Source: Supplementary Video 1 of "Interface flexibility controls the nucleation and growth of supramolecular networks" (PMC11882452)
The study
The authors build three-armed DNA tiles (three-point stars, 3PS) that bind each other weakly through base stacking at the blunt ends of their arms. They vary arm length (short, 2 helical turns; long, 2.5 turns) and terminal bases (TATA, GCTA or GCGC, from weakest to strongest expected stacking), and ask how each affects assembly on a surface.

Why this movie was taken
It is one of six high-speed atomic force microscopy (AFM) movies, one per tile variant. This one is short GCGC. No cells and no fluorescence: purified synthetic DNA on mica in buffer with magnesium acetate, imaged from tile injection (about 6 nM for short tiles) while tiles keep adsorbing from solution. Colour is height; in the paper's AFM images dark is background (0 nm) and the brightest is DNA (about 2 nm). Single panel. The paper gives about 0.4 frames per second (256 lines at 100 Hz); playback speed is unknown and many file frames are repeats. No clock or scale bar is visible in the frames supplied.

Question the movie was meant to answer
How do short GCGC tiles arrange themselves on the surface over time, and how do any assemblies change?

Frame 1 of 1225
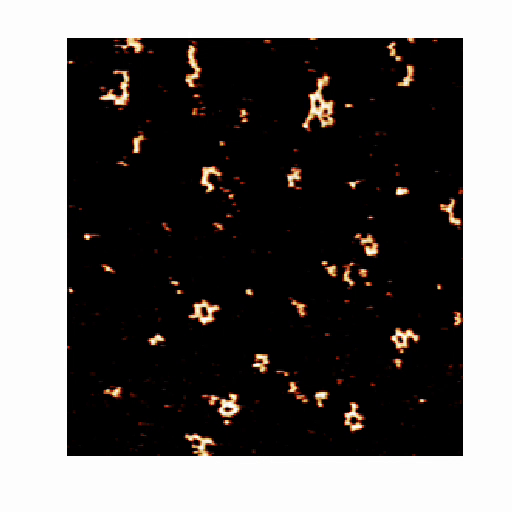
The system is a set of synthetic DNA tiles, each a rigid-looking junction with three short double-helical arms ending in blunt GC-rich faces. Magnesium bridges the negatively charged DNA and mica, holding tiles flat but, if binding is loose enough, free to slide and rotate. When two arm ends meet, their terminal base pairs can stack, a weak, reversible bond with no sticky-end pairing. Three arms at about 120° favour six-membered rings and, if extended, a honeycomb, though flexible junctions would allow other ring sizes. GCGC should stack most strongly of the three termini, so the test is whether bonds last long enough to build networks yet break often enough to correct mistakes.

Assembly has already begun at low coverage. Most of the mica is bare, but tiles have joined into open, kinked chains, hook-like arcs that look like incomplete rings, and a few closed rings whose unpaired arms project outward like spokes, available for further stacking. One cluster seems to hold two rings sharing an edge, perhaps a honeycomb seed. The faint, broken specks are probably single tiles or small oligomers moving during the line-by-line scan, whereas larger assemblies are held still enough to trace. Whether arcs close into rings cannot be told from one frame.

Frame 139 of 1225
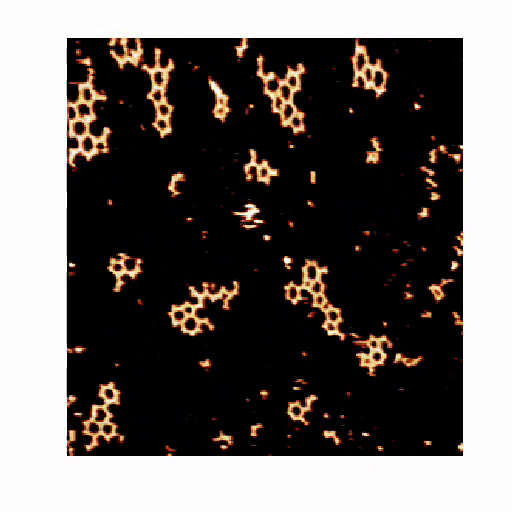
The tiles are now building honeycomb fragments: rings share edges in strips and patches of about two to six, where earlier there were mostly chains and lone rings. This supports the honeycomb-seed reading. A tile on a shared edge can stack through all three arms, so its chance of escaping should fall sharply, which probably favours fused rings over loose chains. Dangling arms at the rims remain docking sites for tiles arriving from solution or sliding across the mica.

Growth is not one-way. A small cluster in the upper middle apparently gained rings until it held three, then fell to two, and now shows one closed ring with an open arc. Even GCGC stacks therefore seem to break and re-form, although gaps between views leave tile-by-tile identity uncertain. Some pores differ in size, suggesting that junctions bend enough to close rings of other than six tiles. The patches also change position, but they do so together, so this is mainly stage drift and does not show that assembled patches slide on the mica.

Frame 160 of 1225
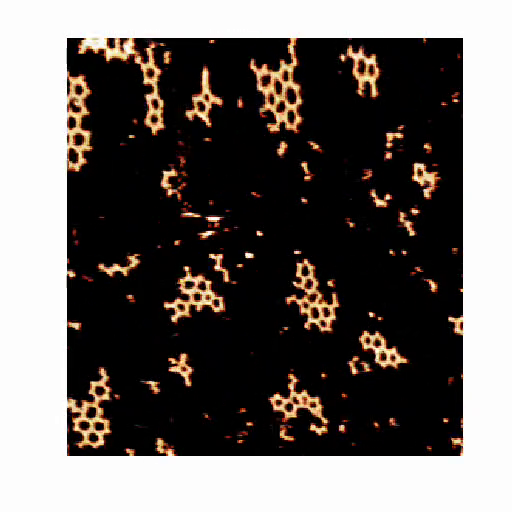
Patch size now seems to govern survival: small assemblies come apart while larger ones gain rings and grow more compact. The upper-middle cluster followed earlier continues downhill, from ring to open chain to a small three-armed fragment, and then it is gone. To the left, a two-ring cluster opens, briefly shows one closed ring, and ends as a kinked chain. Meanwhile the large upper patch widens from a slanting strip to roughly seven rings, and the lone ring at lower centre becomes a short fused row.

This resembles nucleation with a critical size: rim tiles held by one or two stacks escape easily, while fully bonded interior tiles rarely do. Freed tiles may feed larger patches, as in ripening, but adsorption from solution could supply them too, and the scanning tip may help break small clusters. Larger patches also remodel: the mid-left one opens before regaining about five rings, probably exchanging weak contacts for better-bonded ones.

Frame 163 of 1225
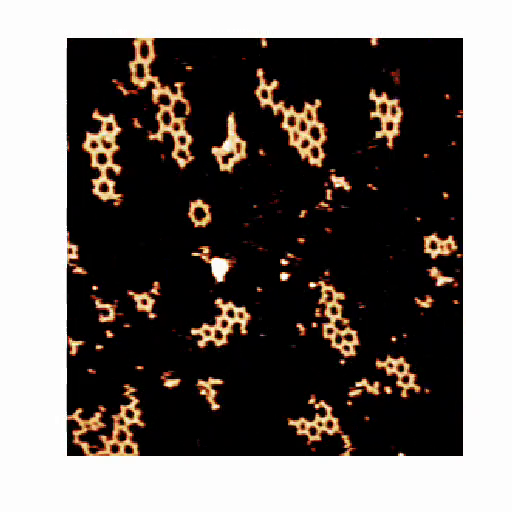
Open tile chains are now closing into rings, so the small assemblies are not simply on a one-way path to dissolution, as my last note implied. Allowing for a shift shared by nearly all structures, the open arc left of centre has become an isolated closed ring, and below it the kinked chain is replaced by a small ring with projecting arms. Closing a chain adds a stack where two free ends meet, so a ring should fall apart less readily. These are probably the same assemblies, but tile exchange between views cannot be excluded.

Larger networks also rearrange. The narrow upper-left strip gains rings and widens, the upper-right pair closes its open legs into a third ring, and the large upper patch acquires a ring through a thin tether. Meanwhile the patch below centre loses rim contacts and rearranges. Stacks still break, even as GCGC favours reclosure.

The shared jump is far larger than the usual step between views and moves the whole field together, so it is stage drift and says nothing about whether patches slide on mica.

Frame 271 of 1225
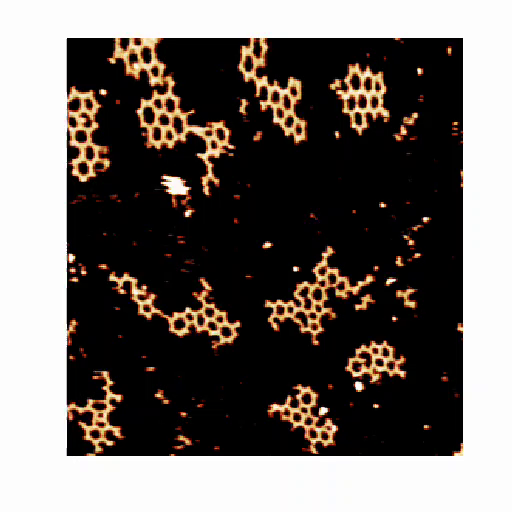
The DNA is becoming concentrated in fewer, larger networks, which now grow by joining neighbours as well as adding tiles. The cluster beside the upper-left strip unravels into a chain, links to the strip and stays attached while the strip fills in to a compact patch. A small cluster likewise joins the right-centre strip, making a branched network. Chains probably act as flexible bridges whose free arms search for partners.

Bridges are reversible: the small cluster at lower left links to its neighbour, separates, then reconnects. The upper-right patch fluctuates before filling in to about eight rings, while the tethered upper patch narrows, so size does not guarantee net growth.

The isolated ring opens or is lost almost immediately, so closure alone protects less than I suggested; a tall mobile object nearby, probably an aggregate, may have disturbed it. Stretched pores near the top probably reflect scan distortion, weakening pore size there as evidence for different tile numbers.

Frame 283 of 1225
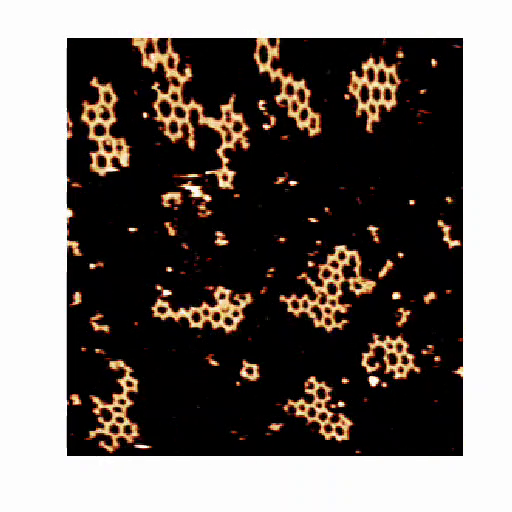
The networks are trading rings and links faster than they gain area, so stacks at rims and bridges appear to be the main sites of exchange. At left centre, the thin bridge first fills into a row of rings, then thins and breaks, leaving a small fragment that rejoins as a shorter chain. The compact patch beside the upper-left strip falls from roughly eight rings to about five as its right edge opens into chains. Across its tether, the small cluster gains rings and its dangling tail closes into a terminal ring. Direct transfer of tiles is possible, but supply from solution would look the same.

The right-centre network condenses from branches into a fuller patch, probably because free arms find partners, then partly reopens. The upper-right patch, with few protruding chains, changes little, suggesting that compactness protects better than ring number alone. The terminal ring also persists beside the tall aggregate, weakening my suggestion that such contact disrupts rings.

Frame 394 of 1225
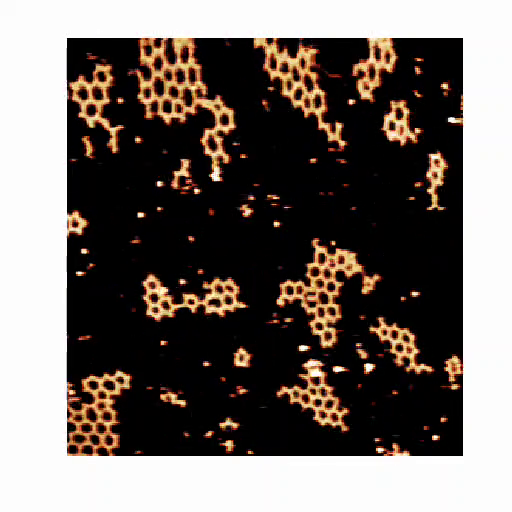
The largest networks are now annealing into compact honeycomb, while smaller patches keep exchanging rings. At lower left, an irregular branch is joined to an ordered lattice that extends up and in from the edge of the field. The two are first tied by a neck only a chain wide, which then fills with rings until branch and lattice are continuous. Some of this lattice enters by drift, but rings also appear on mica that was visibly bare before. Growth from beyond the field, with tiles capture along the neck, probably accounts for it. The upper-left patch fills more gradually from a necked strip to about fifteen rings, so its interior tiles probably gain a third stack and become harder to lose.

The tethered cluster beside it loses its terminal ring, briefly fills in, then thins to a chain of two rings. The right-centre network narrows and briefly links to the patch below, separates, then recompacts. The left-centre row breaks and rejoins through a thin link. GCGC stacks therefore remain reversible.

The upper-right patch narrows as small clusters form nearby, weakening my claim that compactness protects it, although part may lie beyond the field.

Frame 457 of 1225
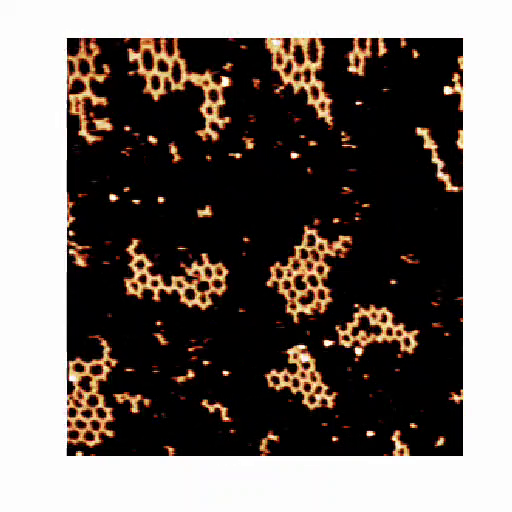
Rim exchange is now reshaping the right-centre network into a compact patch. Its side branches and lower tail give way to fused rings early in the interval, and the rounded form then persists. Rim tiles probably detach and rebind where they can make more stacks. It is not a perfect honeycomb, because some interior pores are enlarged or irregular, probably from missing tiles or strained rings.

Compaction is not universal. The patch to its lower right opens into an arch around a large pore, while the left-centre row thickens its bridge and gains rings at its right lobe. The lower-left lattice keeps its ordered core, but its upper rim opens into a hooked chain.

Small assemblies remain short-lived: a ring with a tail appears at mid-field and is soon reduced to a fragment. The small upper-right clusters shrink, and a long zigzag chain later appears nearby, possibly from their tiles. Drift carries part of the upper patches out of view, so their apparent loss is not reliable evidence of disassembly.

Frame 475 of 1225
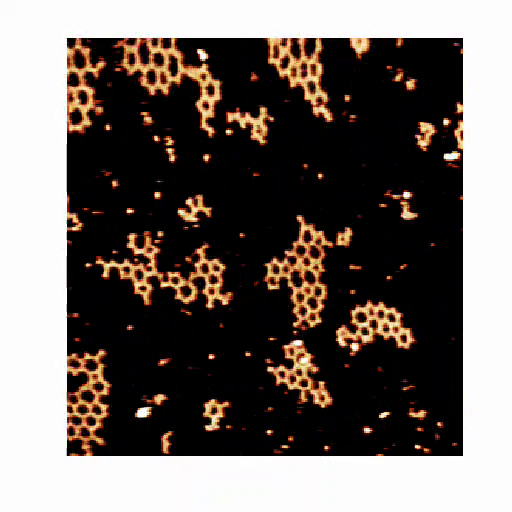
The honeycomb patches are now repairing their interiors, as irregular pores are replaced by ordinary rings. The arch lower right of centre first opens, then closes its large pore into a compact crescent of fused rings. The right-centre network likewise resolves most of its enlarged lower pores while lengthening downward and narrowing, so the rounded shape I called persistent was only temporary. Strained or underbonded tiles around a defect probably detach readily and are replaced by tiles that can stack through all three arms, although whether these come from the patch or from solution is not visible.

Sparse parts go the other way. The left-centre row loses rings from its right lobe, leaving an open arc, while its left lobe extends new branches. The long zigzag chain shortens, curls and is reduced to fragments, fitting weak protection by one or two stacks per tile. The lower-left lattice loses its hooked chain but keeps its ordered core. A small ring near the lower edge opens and re-forms, so repair and loss both rely on reversible GCGC stacking.

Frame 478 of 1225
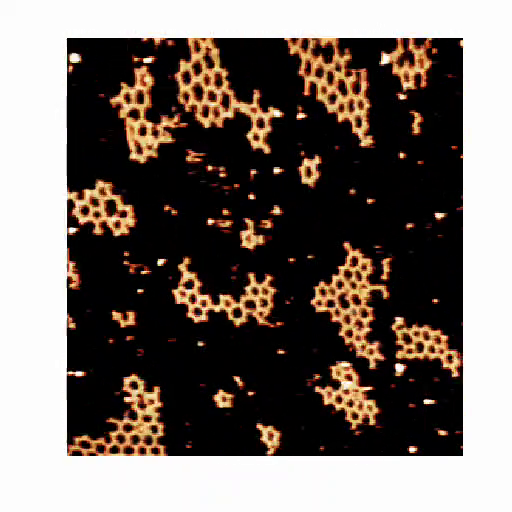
Exposed notches and open arcs are being filled, so rims are annealing towards closed, shared-edge rings. Allowing for a large shared drift, the right-centre network fills the notch beside its left lobe and gains rings at its lower tip, while the patch below draws its tail into a more compact body. A tile entering a notch can stack with more neighbours than one at a protruding tip, so it probably escapes less often.

The crescent loses its hooked end and fills its concave side, becoming a short double row. The left-centre row sheds the side branches on its left lobe, and its right lobe closes the open arc, so my contrast between repair in compact patches and loss in sparse ones was too sharp.

Small assemblies also close: the branched cluster above mid-field becomes a single ring. A new star with apparently five arms near the lower edge is probably a five-tile ring, supporting flexible junctions. Patches at the left edge mainly drifted into view.

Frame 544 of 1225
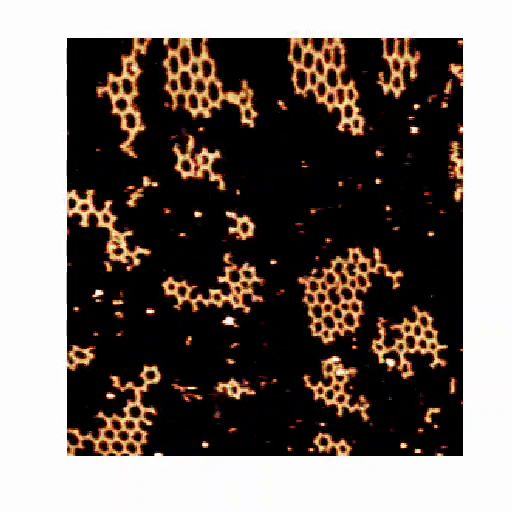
The right-centre network is annealing into a broad, nearly continuous honeycomb. It loses its lower tail, fills in along its lower left side, and reaches about twenty rings with few defects, then holds that form apart from a new dangling chain. Tail tiles may have rebound in the body, where more can make three stacks, although capture from solution would look the same.

Elsewhere rims open, so the closure I described last time was not a lasting trend. The left-edge patch loses rings and becomes a thin row, linking to a small ring cluster, separating, then apparently relinking. The crescent opens before regaining rings mainly on its right. The lower-left lattice keeps its core while its upper arm thins to a chain ending in a ring.

Small assemblies turn over fastest: the lone ring and five-armed star vanish early. A column of rings briefly joins the left-centre row, then breaks away and shrinks to one ring. Below the tethered patch, a new cluster forms two rings, suggesting that nucleation continues while larger lattices mature.

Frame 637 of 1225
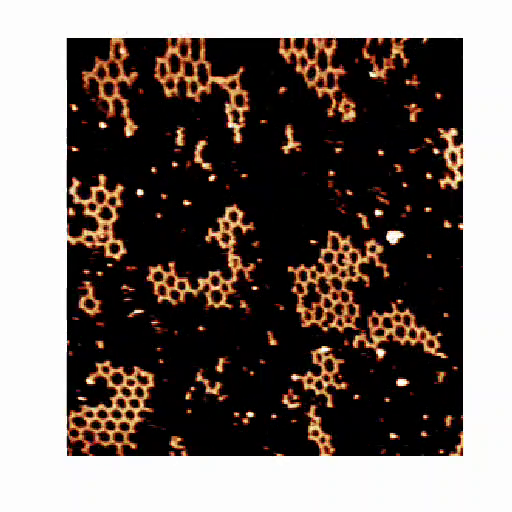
The right-centre network opens and then largely heals, so the stable form I described last time was temporary. Its lower left side is lost, leaving a branched body with irregular gaps, and late in the interval rings refill most of it, except for a large pore at the left rim. Even a patch of about twenty rings therefore keeps breaking GCGC stacks; tip contact may contribute.

The lower-left lattice does the opposite: its thin upper arm thickens into several rows of rings continuous with the ordered core. Drift brings more lattice into view, but the arm's growth is real. The left-edge patch also condenses, its chain-like link becoming part of a fused cluster.

Links remain provisional. The mid-field ring gains neighbours, joins the left-centre row as that row's own bridge breaks, separates, then reattaches by a thin chain while the bridge is restored. The two-ring cluster below the tethered patch breaks down into chains, briefly docks with that patch, and is reduced to fragments, so that nucleus did not survive.

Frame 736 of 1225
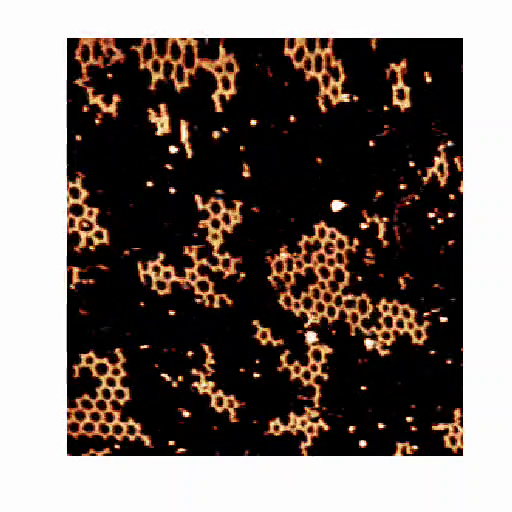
The largest networks are now growing by fusion, after several failed contacts. The right-centre network loses rings along its left side and reaches the crescent patch first through thin chains, which break and re-form within a few views. A wider contact follows and parts again. From about frame 688 rings bridge the gap and the two are joined in nearly every view, although late in the interval the seam thins to a few links at its lower edge. Rings refill much of the left side, but the rim gap remains. A single chain of tiles holds the patches by one stack at a time, whereas a row of rings shares the hold among several, which probably explains why only the broad contact lasts. If the lattices meet with mismatched orientation or spacing, some arms at the seam may still be unpaired.

The mid-field cluster detaches from the left-centre row, compacts to about three rings, then rejoins through a wider strip that partly persists. The row also reaches toward the right-centre network with a chain that soon retracts or breaks, so most first contacts remain provisional.

The tethered cluster thickens from a chain into fused rings. By contrast, the lower-central cluster grows to several rings, then falls back to a chain with about two, another nucleus that fails to hold its gains.

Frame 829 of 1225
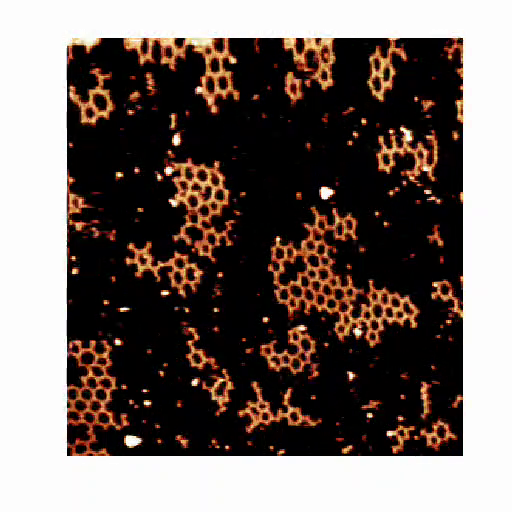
The fusion is becoming secure, and the joined lattice now loses tiles mainly at its outer edges. The seam stays thin for a short while, held by a few links along its lower edge, then refills with shared rings by about frame 760, and the former crescent remains attached through a broad band. A tile entering that gap can stack towards both lattices, which probably lets the seam seal itself, so the weakness I suggested did not last. At the other side, the left rim opens late into a large gap edged by a thin arc of rings. Above, a side branch forms two rings, separates with fewer, and is finally replaced by or reattached as a linked pair.

The mid-field cluster grows most. It first narrows to a strip, sends out branching chains, then fills quickly to about a dozen rings while its link to the left-centre row apparently breaks. The chains probably acted as scaffolds: closing the gaps between them gives tiles a second or third stack.

Small assemblies still turn over. A ring beside the tall aggregate closes, opens and vanishes, and the lower-central cluster gains rings before returning to fragments. At far right, small clusters join into an arch.

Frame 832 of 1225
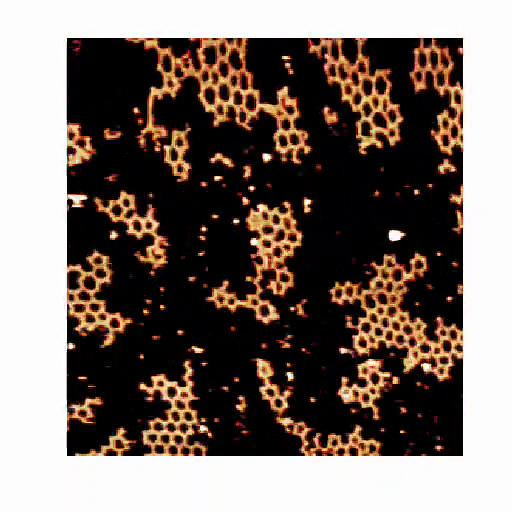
Rim stacks keep exchanging while the ordered cores persist, once the large drift shared by all structures is allowed for. The mid-field cluster keeps its honeycomb body but opens around a large pore in its lower part, and there it docks again with the left-centre row, so the break I described last time was temporary. The row gains a ring on its left lobe as its right lobe loses at least one.

The fused right-centre lattice loses the thin arc that enclosed its left gap, leaving the gap open and a two-ring arm above it. Arc tiles held by two stacks probably escape more easily than three-bonded ones. The linked pair at its top is reduced to a single ring, while the seam to the former crescent still holds. The arc-shaped patch below loses rings and becomes irregular.

Lower-central fragments gain rings and join by a chain to a cluster near the lower edge. One pore in the mid-field cluster is now filled, perhaps by a trapped tile. Lattice entering from the left and top mostly reflects drift, not growth.

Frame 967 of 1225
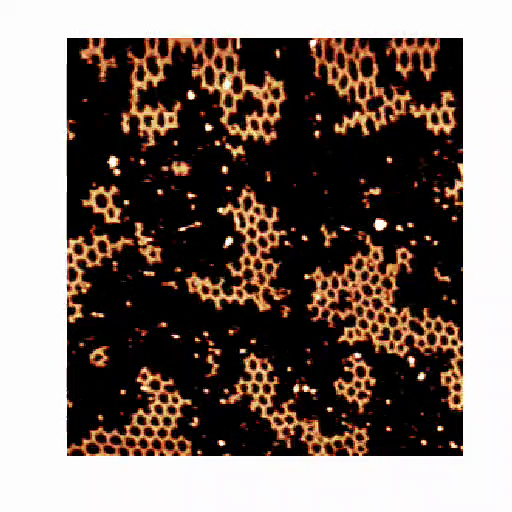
The joined lattices keep refilling their rims while narrow bridges swap partners, so compact networks gain order without any link becoming permanent. The right-centre lattice fills most of its open left gap, turning the separate two-ring arm into part of a broad honeycomb, and its seam to the former crescent still holds.

The mid-field cluster first thins to a J-shaped strip, then thickens again into fused rings, closing its large lower pore and broadening its junction with the docked row. A surviving strip probably acts as a template, offering incoming tiles two or three stacks.

Near the upper left, a small cluster grows and joins the large patch through a row of rings, which thins and breaks; it stays attached to the neighbouring strip but loses rings. The tethered cluster gains a second contact, enclosing a large gap. The diagonal ring chain at left breaks, rejoins and breaks again.

The lower-central cluster builds to about six rings, its best gain so far. The lower-left lattice joins its neighbour, although drift reveals part of that connection.

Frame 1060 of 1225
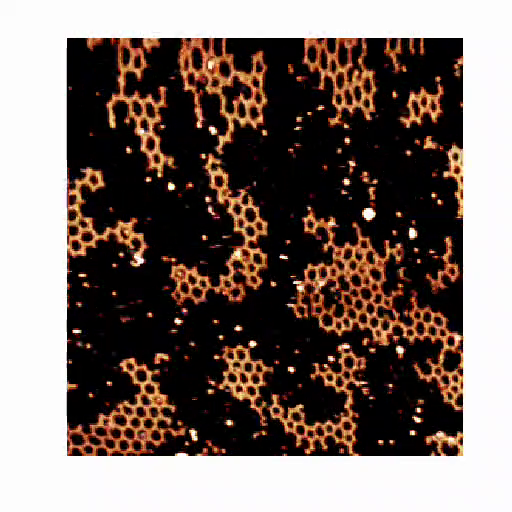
The networks are reaching across bare mica with chains of rings, turning separate patches into near neighbours. Late in the interval the mid-field cluster sends a chain upward while the tethered cluster's tail grows down to within about a ring's width, with no clear join yet. The upper-left strip's lower cluster also extends a ring chain. Chain ends probably capture passing tiles or small fragments, gaining reach at the cost of few stacks per tile.

At left, the isolated pair of rings falls to one, regrows, and is finally joined to the edge patch, which also regains the diagonal chain. The six-ring lower-central cluster links to its lower neighbour, separates, then relinks.

Gains are paid back elsewhere: the mid-field body thins as its docked row thickens, and the upper-right patch loses its side row but becomes more compact. The right-centre lattice reopens a large pore on its left, so the filling I described last time did not last, although its seam to the former crescent holds.

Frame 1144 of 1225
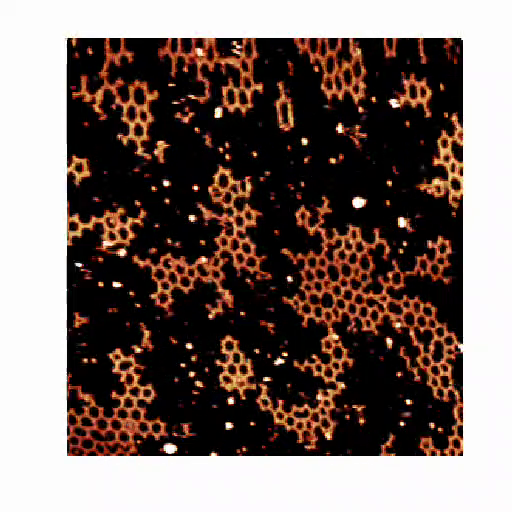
The largest lattice is healing and widening, while the chains reaching across bare mica make contacts that do not last. The right-centre lattice closes its large left pore early and stays nearly continuous, and the former crescent thickens into several rows, filling its own large gap. Vacancies probably fill readily because an incoming tile can stack through two or three arms at once. A small cluster at the right is now linked, or nearly linked, through a ring.

The mid-field and tethered clusters do join at the start of the interval, through a chain of tiles that parts, re-forms and is gone by about frame 1075. A stranded fragment later attaches to the mid-field side as a chain, and a second approach near frame 1132 leaves at most a faint link before both ends retreat. A single-file bridge fails wherever any one stack opens, which probably explains its short life. The upper-left strip's ring chain instead widens into a double row, suggesting some chains survive long enough to template growth.

At left, the upper arm detaches early and persists as one ring, so that junction was temporary. The lower-central cluster also loses rings and its link, while its neighbour's thin arch contracts into a fuller patch.

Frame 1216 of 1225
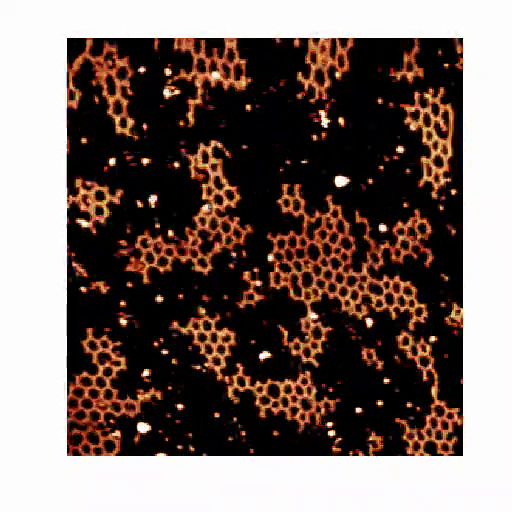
The largest lattice keeps its ordered core while the chains and narrow necks at its margins break and swap partners. The lower-central cluster reaches its neighbour by a short chain about midway through the interval, and the link holds and becomes ring-based, so the loss I described last time was soon reversed. That neighbour then splits at its own neck: its lower half becomes a compact row fused with the cluster, and its upper half now hangs from, or nearly touches, the right-centre lattice.

The thickened former crescent did not last. Late on, its lower arm thins and breaks away, leaving a fragment tied by a chain to the lower-right patch, although its original seam still holds. Neck tiles probably escape most easily because few parallel stacks share the hold, though tip contact may help.

The mid-field body and docked row stay joined, with turnover mainly at their ends. The mid-field and tethered clusters again send chains towards each other and almost meet near frame 1207, then draw apart, so single-file contacts remain brief. GCGC tiles therefore still remodel late in the movie. The lower-right and upper-right patches enlarge partly by drift.

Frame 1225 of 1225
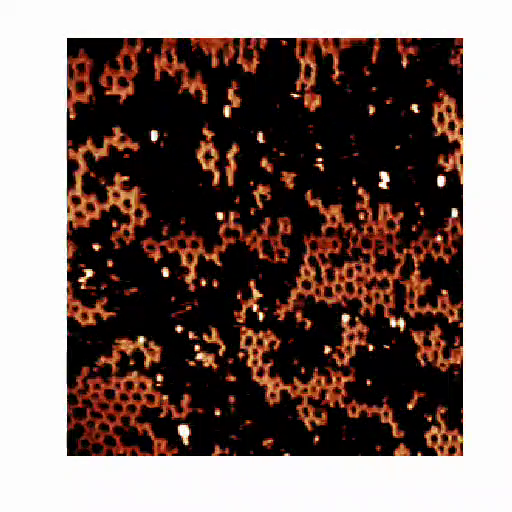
The networks suddenly lose many closed rings at the end of the movie, in one early step, and only a few return. After allowing for a large shared shift, the mid-field body falls from fused rings to a thin chain and then to separate pieces, while its docked row keeps only a few rings. The lower patch also thins into an irregular row with a trailing chain, and the lower-left lattice's upper arm opens into an arch. The lower-left core stays ordered, although drift accounts for much of its apparent widening. The right-centre lattice keeps much of its honeycomb body but has ragged rims.

This again fits easier escape of tiles with fewer stacks, but the event is unlike the exchange seen before. About half of the resolved rings disappear while the area covered by DNA hardly falls, the DNA appears lower, and pores are distorted beside a streak across the field. Some rings are therefore probably unresolved rather than gone. The rest may have been torn by a changed or harder tip contact, or lost during an unrecorded pause, because this single step alters the field more than a long run of earlier views. This final state is poor evidence for the lattice's intrinsic stability.

